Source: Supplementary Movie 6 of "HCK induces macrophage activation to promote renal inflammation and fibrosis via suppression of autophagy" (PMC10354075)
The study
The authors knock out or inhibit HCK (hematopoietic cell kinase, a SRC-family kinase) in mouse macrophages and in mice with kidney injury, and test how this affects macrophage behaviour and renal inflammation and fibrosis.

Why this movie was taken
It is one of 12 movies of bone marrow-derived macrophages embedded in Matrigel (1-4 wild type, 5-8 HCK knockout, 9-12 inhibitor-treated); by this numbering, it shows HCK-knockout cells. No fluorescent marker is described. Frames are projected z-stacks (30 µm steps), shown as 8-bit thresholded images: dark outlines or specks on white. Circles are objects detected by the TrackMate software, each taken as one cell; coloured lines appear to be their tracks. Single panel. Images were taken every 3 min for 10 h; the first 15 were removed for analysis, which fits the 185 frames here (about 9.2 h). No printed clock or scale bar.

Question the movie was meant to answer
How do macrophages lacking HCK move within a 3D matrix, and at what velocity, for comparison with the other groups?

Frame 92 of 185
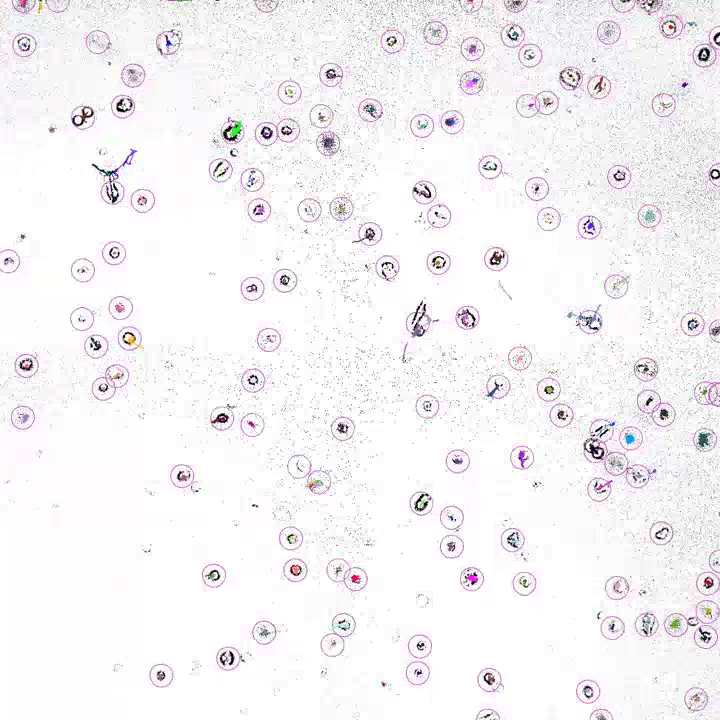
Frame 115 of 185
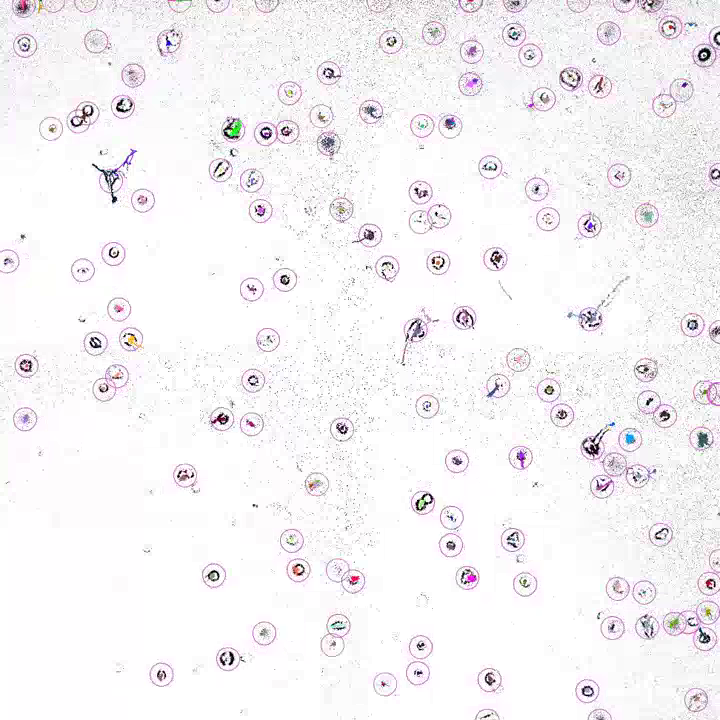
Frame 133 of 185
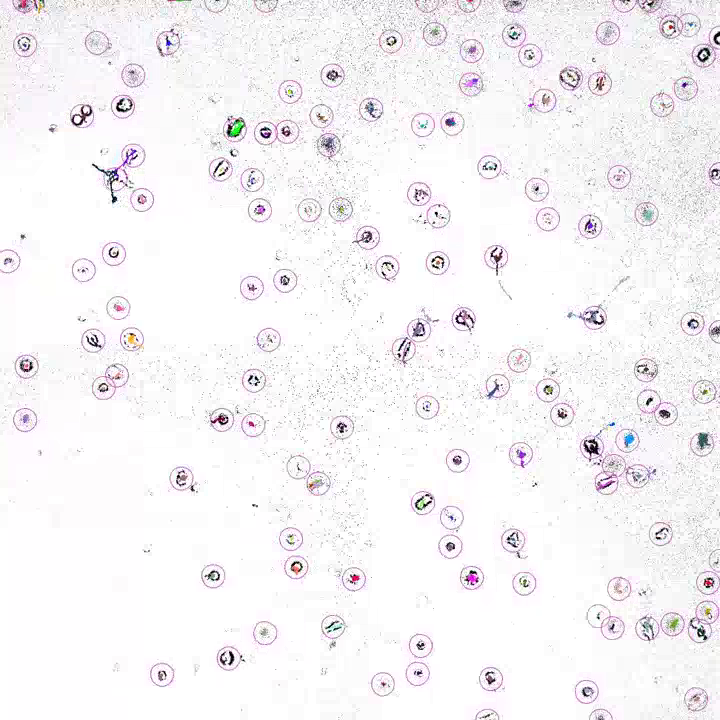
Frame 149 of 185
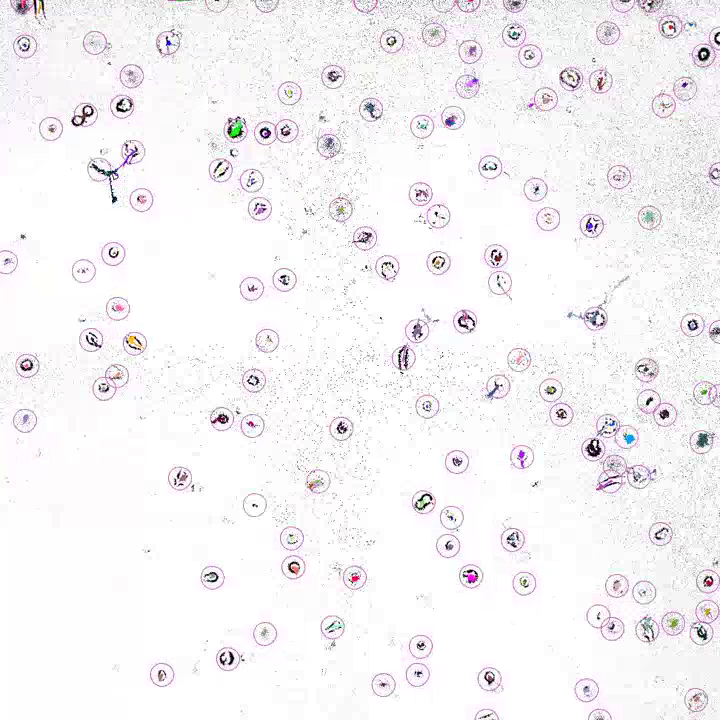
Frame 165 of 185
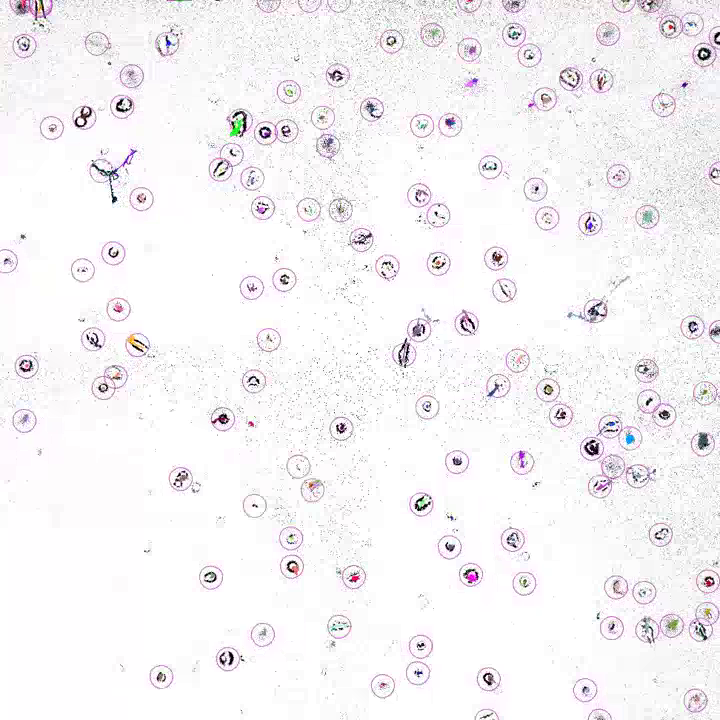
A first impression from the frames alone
A faint body appears to join a larger macrophage, which later moves up the same line. Seen: the faint, speckled object keeps its place for the first hours, then its detection shifts toward the larger cell between about frames 85 and 106. It is no longer detected separately from about frame 111. A line then joins its old position to the larger cell. From about frame 158 the larger cell, now compact and dark-edged, leaves its old path and advances along this line toward where the faint body came from. The notes do not describe this. Inference: a thin or out-of-focus macrophage may have migrated into contact and the larger cell then used the opened channel; the larger cell may have taken up a dying cell or fragment; or the two may simply overlap and later part. If a channel was reused, the gel holds a memory of earlier passage that another cell can exploit without HCK. Moderate confidence in the approach, low in the mechanism.

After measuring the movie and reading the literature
Faint cell slides to neighbour, which then advances
In one pair of mouse macrophages lacking the kinase HCK, a faint body slides through the gel towards a larger cell, which later moves a short way back along the same line; this resembles the known to-and-fro of macrophages in gel tunnels, and the film cannot show whether the two touched, fused or shared a channel.

What cannot be tested comes first: these are projected, thresholded images with 30 µm steps, so depth, contact and identity of the faint object are unknown, and the finding rests on 1 pair in 1 movie.

In this film of HCK-knockout macrophages in Matrigel, a dim body sits up and to the right of a larger, dark-edged cell. The first reader saw it approach and vanish, a line appear, and the larger cell move up that line.

The approach is real. After masking drawn tracks and circles, the dim signal forms one band that rests until about frame 50, speeds up, and reaches the larger cell's edge by about frame 125-135; parallel controls stay flat. It begins about 35 frames earlier than reported. From about frame 95 the body thins into two parallel edges, like clearly elongated migrating cells in knockout Movie 7. Its last detection is at frame 113, about 31 px from the larger cell's centre.

Much of the 'line' is not biology: two of its three pieces are whole-film track drawings. Only the dashes between them, frames 101-150, are image signal. They may be the thin cell, a process of the larger cell, or both; that cell had long processes at frames 36-58, one briefly circled as a cell.

The larger cell then advances along the line by about 13 px in frames 155-185, without reaching the dim cell's recorded track. By eye its late process bends away, though the sector measure still peaks near the line. No residual signal remains at the dim cell's old place. The rise in dark pixels is too small to support engulfment or fusion.

Elsewhere, the exact sequence was established in 0 of 5 movies. Only 3 of 31 automatic converging pairs, Movie 9 left out, show the partner moving back, and two of these were not inspected. By eye, related to-and-fro or following occurs in knockout Movie 7 and wild-type Movie 1, so nothing here is specific to the knockout.

The source paper gives only velocities for this experiment; the supplement passages found describe no such events. Bone marrow macrophages digging and shuttling in Matrigel tunnels is published (PMC6706153), as is path-making by macrophages in dense matrix, reduced without Hck (PMC4594015). The likeliest reading is ordinary elongated migration seen dimly. Whether an HCK-null macrophage can use another's channel is left open, and needs unprojected stacks, two-colour cells and labelled matrix.

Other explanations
1. The dashes in frames 101-150 are a process of the larger cell (about 40% for that interval). For: it has long processes above and below at frames 36-58, one circled as a separate object at frame 44; its 45-60 degree sector is among the strongest from frame 101 on. Against: the band starts at the faint body and runs towards the cell, opposite to a growing tip. Both may meet.
2. Overlap at different depths (about 45%, compatible with the best explanation). For: 30 µm projected steps, faint look. Against: nothing decisive.
3. Engulfment or fusion (about 7%). For: the signal ends at the cell, and dark fraction within 10 px rises from 0.213 to 0.272. Against: it was already 0.231 at frames 41-60, so the rise is within the cell's own variation; no death or membrane marker.
4. Wrongly linked noise (under 5%). Against: flat controls.
5. Pre-existing gel path used by both (about 15%). Against, weakly: nothing visible in the gap during frames 1-70.

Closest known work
PMC6706153 (opened) is nearest: bone marrow macrophages dig tunnels in Matrigel and shuttle backwards and forwards in them. Same: cell type, gel, to-and-fro on a line. Differs: beside tumour spheroids, no HCK knockout; the passages read do not describe one macrophage using another's tunnel. Left as new: only the possibility that an HCK-null cell uses another cell's channel, untested here.
PMC4594015 (opened): review; in dense matrix macrophages use elongated mesenchymal migration and create paths, and this mode is reduced in Hck-/- macrophages. No pair event.
PMC8257581 (search result only): cells guided by long-lived spatial memory of their own footprint.
PMC7316750 (search result only): macrophage fusion in 3D matrix.
PMC10354075 (source, passages read): not described.

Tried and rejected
Line as pure track drawing: true for two of three pieces, so masked. Band as the TrackMate circle only: circles masked, band remained. Background: parallel controls flat. Dark fraction as a test for engulfment: rise within the cell's own range, not used. Late process off the line: seen by eye, not borne out by the sector peak, so left open. Old position after departure: no residual signal there against control, p 0.30, so no lasting visible track. Automatic pair search recovered the target but is too noisy for rates and missed events seen by eye. A check failed on a missing module and was rerun. Two searches for tunnel re-use by a second macrophage found nothing directly on point.

